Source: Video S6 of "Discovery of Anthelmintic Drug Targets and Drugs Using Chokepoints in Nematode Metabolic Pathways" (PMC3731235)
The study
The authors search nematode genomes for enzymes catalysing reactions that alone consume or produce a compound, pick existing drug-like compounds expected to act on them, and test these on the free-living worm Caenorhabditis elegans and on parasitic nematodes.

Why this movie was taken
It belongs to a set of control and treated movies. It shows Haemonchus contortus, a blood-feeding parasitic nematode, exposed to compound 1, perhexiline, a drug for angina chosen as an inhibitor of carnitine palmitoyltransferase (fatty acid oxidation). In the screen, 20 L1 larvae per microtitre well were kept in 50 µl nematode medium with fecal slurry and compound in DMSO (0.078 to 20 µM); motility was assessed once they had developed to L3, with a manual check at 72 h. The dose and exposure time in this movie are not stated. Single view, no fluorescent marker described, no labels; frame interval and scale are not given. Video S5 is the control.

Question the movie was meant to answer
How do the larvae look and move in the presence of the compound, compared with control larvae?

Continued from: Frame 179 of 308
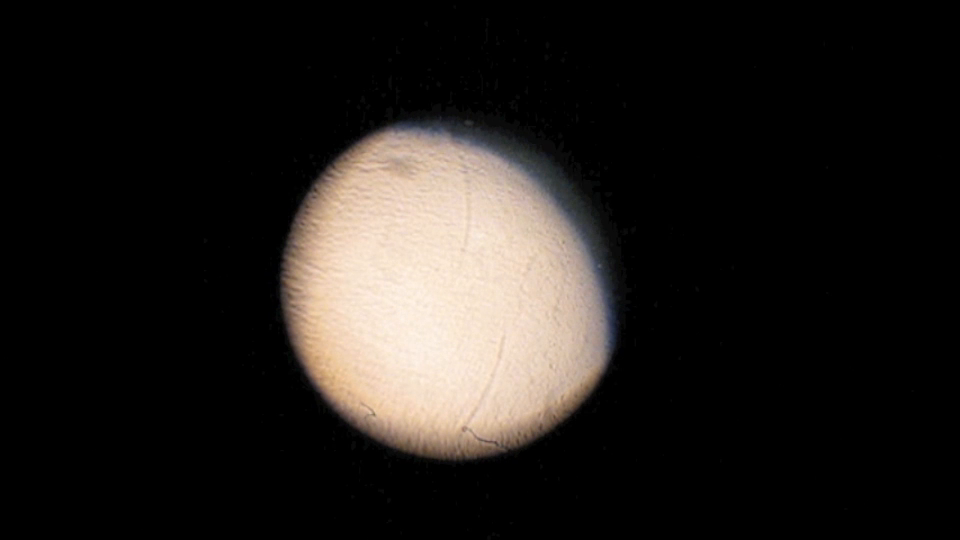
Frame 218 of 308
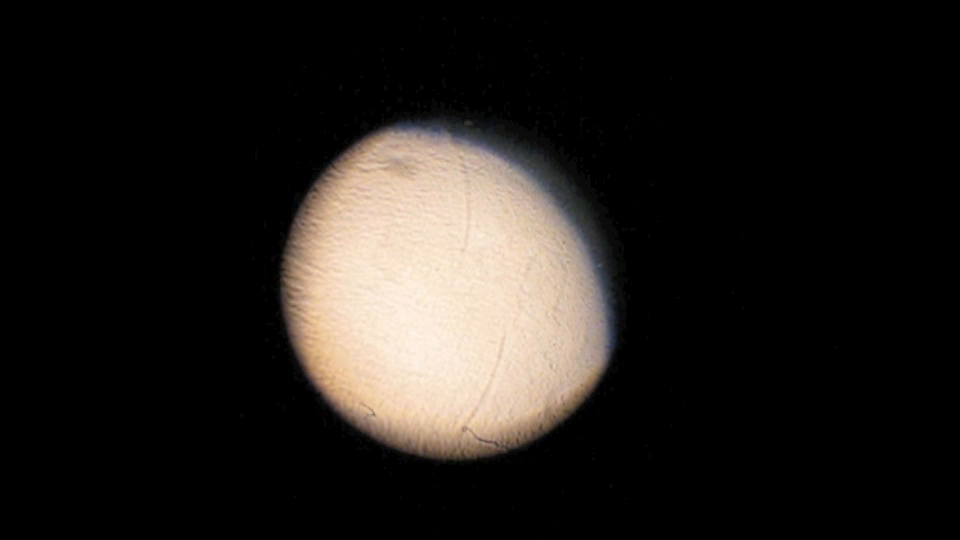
Neither extended larva bends, twitches or travels over these thirty-nine frames, and the specks elsewhere hold their places.

The lighting itself may be a weak test of rest. In other work, Haemonchus L3 are given at least five minutes of light to restore their movement before motility is measured (PMC12492879), and larvae that stay motionless under a microscope's strongest light have been scored as dead (PMC7761828). This well stays brightly lit without any visible bending, which argues mildly for larvae that cannot respond, as expected if perhexiline had left their muscle or nerves unable to work. It is not decisive: the time in light before filming is unknown, and paralysed and dead larvae would look the same.

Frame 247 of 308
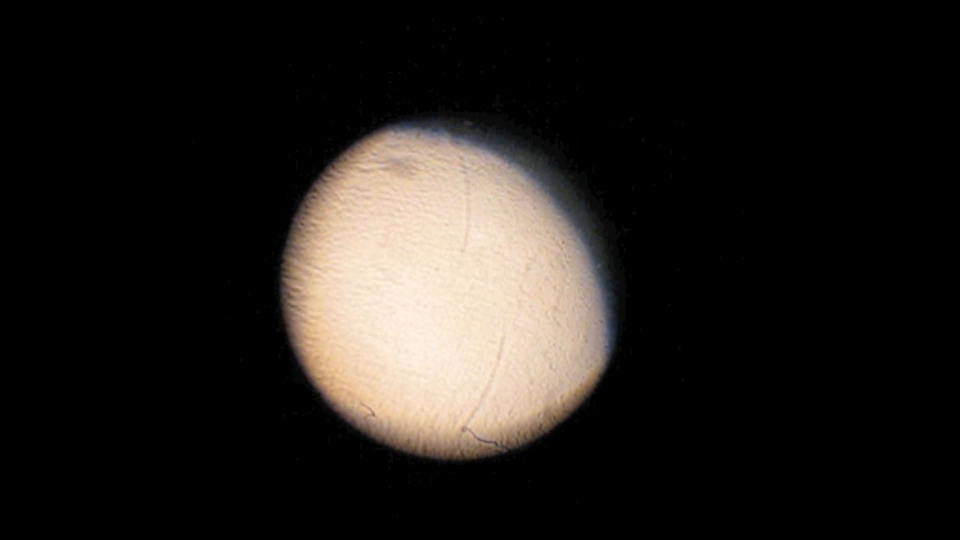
Neither extended larva bends or travels over these twenty-nine frames. Their outlines stay in place to within about one hundredth of a body length, so the larvae do not even drift.

The lack of passive drift suggests that both larvae lie settled on the well floor or are stuck to it. Nematodes are slightly denser than water, so a larva that stops swimming normally sinks, and a paralysed, dead or resting one would end up there alike. Settling therefore fits lost swimming under perhexiline without showing that fatty-acid-derived ATP has run out in the body-wall muscle. Transfer to drug-free medium could help: recovered movement would point to reversible paralysis or rest, although failure to recover would not identify carnitine palmitoyltransferase as the target.

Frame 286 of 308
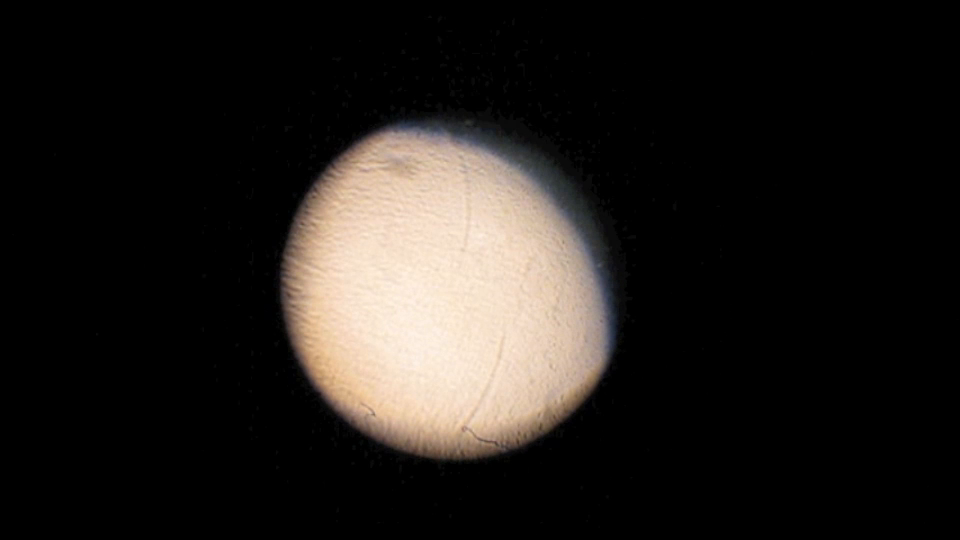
Neither extended larva bends or travels over these thirty-nine frames, and no larva swims elsewhere in the well. The control larvae fit several bend cycles into a movie of this many frames.

One of these larvae appears to touch the looped end of the wavy mark at the well's edge. The overlap is accidental, since that mark lies in the optics, so the larva is not trapped by a fibre or tethered to another worm. Nothing visible holds its body down. Its stillness is therefore more likely to come from the larva itself, whether through muscle short of ATP, another effect of perhexiline, rest or death, although sticking to the plastic is not excluded.

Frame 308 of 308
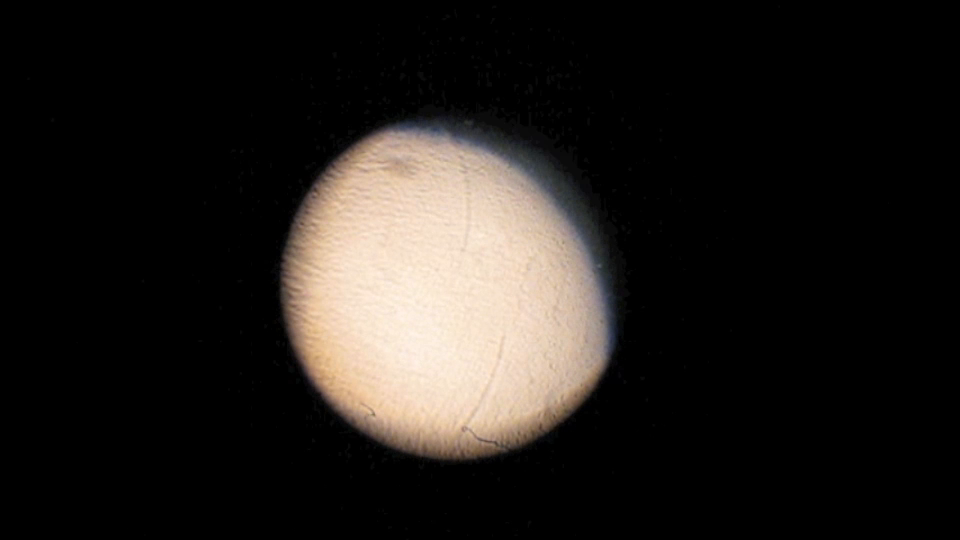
The two extended larvae finish the movie as they began it, without a body bend or any travel. Over these last twenty-two frames each keeps its shallow arc, with no twitch at either end.

Across the whole movie, no dorsal-ventral wave of muscle contraction is visible in the well, while the control larvae coil, straighten and swing throughout almost the same number of frames. That is the outcome expected if perhexiline abolishes motility, and the extended posture fits body-wall muscle that no longer holds a bend. Rest and death are not excluded. Linking the stillness to carnitine palmitoyltransferase would need more: in mammals, medium-chain fatty acids largely bypass this enzyme, so if the same holds in Haemonchus, rescue by feeding them would support blocked fatty acid import over general toxicity.

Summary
Haemonchus larvae swim when dorsal and ventral body-wall muscles contract alternately against a pressurised body cavity. Infective L3 do not feed and are known to draw much of their ATP from stored lipid. Carnitine palmitoyltransferase admits long-chain fatty acids to mitochondria, so perhexiline should cut this supply, although glycogen and trehalose could partly compensate.

Two larvae are most probably in view: long, slender bodies lying extended in shallow arcs, about as long and thick as the control larvae. Both keep their posture and place from frame 1 to frame 308, to within about one hundredth of a body length once the image has settled. No other larva swims in the field and nearby specks stay still. The darker wavy line and short hook at the well's edge are marks in the optics, present in the same places in the control, and are not worms. The larvae show no visible muscle activity, whether from drug injury, death or rest.

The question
The movie answers the question fairly well. With perhexiline, the larvae lie extended and motionless; frames 1, 90, 178 and 308 show the same postures. In the control, Video S5, three larvae in full view coil, straighten and swing throughout 305 frames, and the clearest repeats its bend about every 35 to 50 frames. Treated larvae are nearly straight, with an end-to-end distance of about 97 to 99 per cent of body length, while control larvae usually fold to about 40 to 90 per cent. The larvae therefore lose visible motility and bending compared with the control. Only two larvae are seen, they are faint, and stage and internal condition are not resolved, so paralysis, death and deep rest cannot be separated. The movie also cannot show that blocked fatty acid import is the cause, as dose, exposure time and metabolism are not shown.

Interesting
First, the treated larvae are straight as well as still. This could mean slack body-wall muscle and not sustained contraction. Confidence is moderate for the posture and low for the cause; in other work some compounds straighten Haemonchus worms whereas moxidectin coils adults (PMC7400099). Touch, washout into drug-free medium and a viability stain would help separate paralysis from death.

Second, the treated larvae are about as long as the control larvae. Perhexiline may have stopped them after they had grown, and not arrested them as L1. Confidence is low to moderate, because equal magnification is assumed and the sheath is not resolved. Staging larvae each day would test it.

Third, the treated larvae look fainter than the control larvae. This could reflect loss of internal contents such as lipid granules, but blocked fatty acid use would be expected to spare lipid, and a difference in focus or lighting is the simpler explanation. Confidence is very low. Higher magnification with a lipid stain would test it.

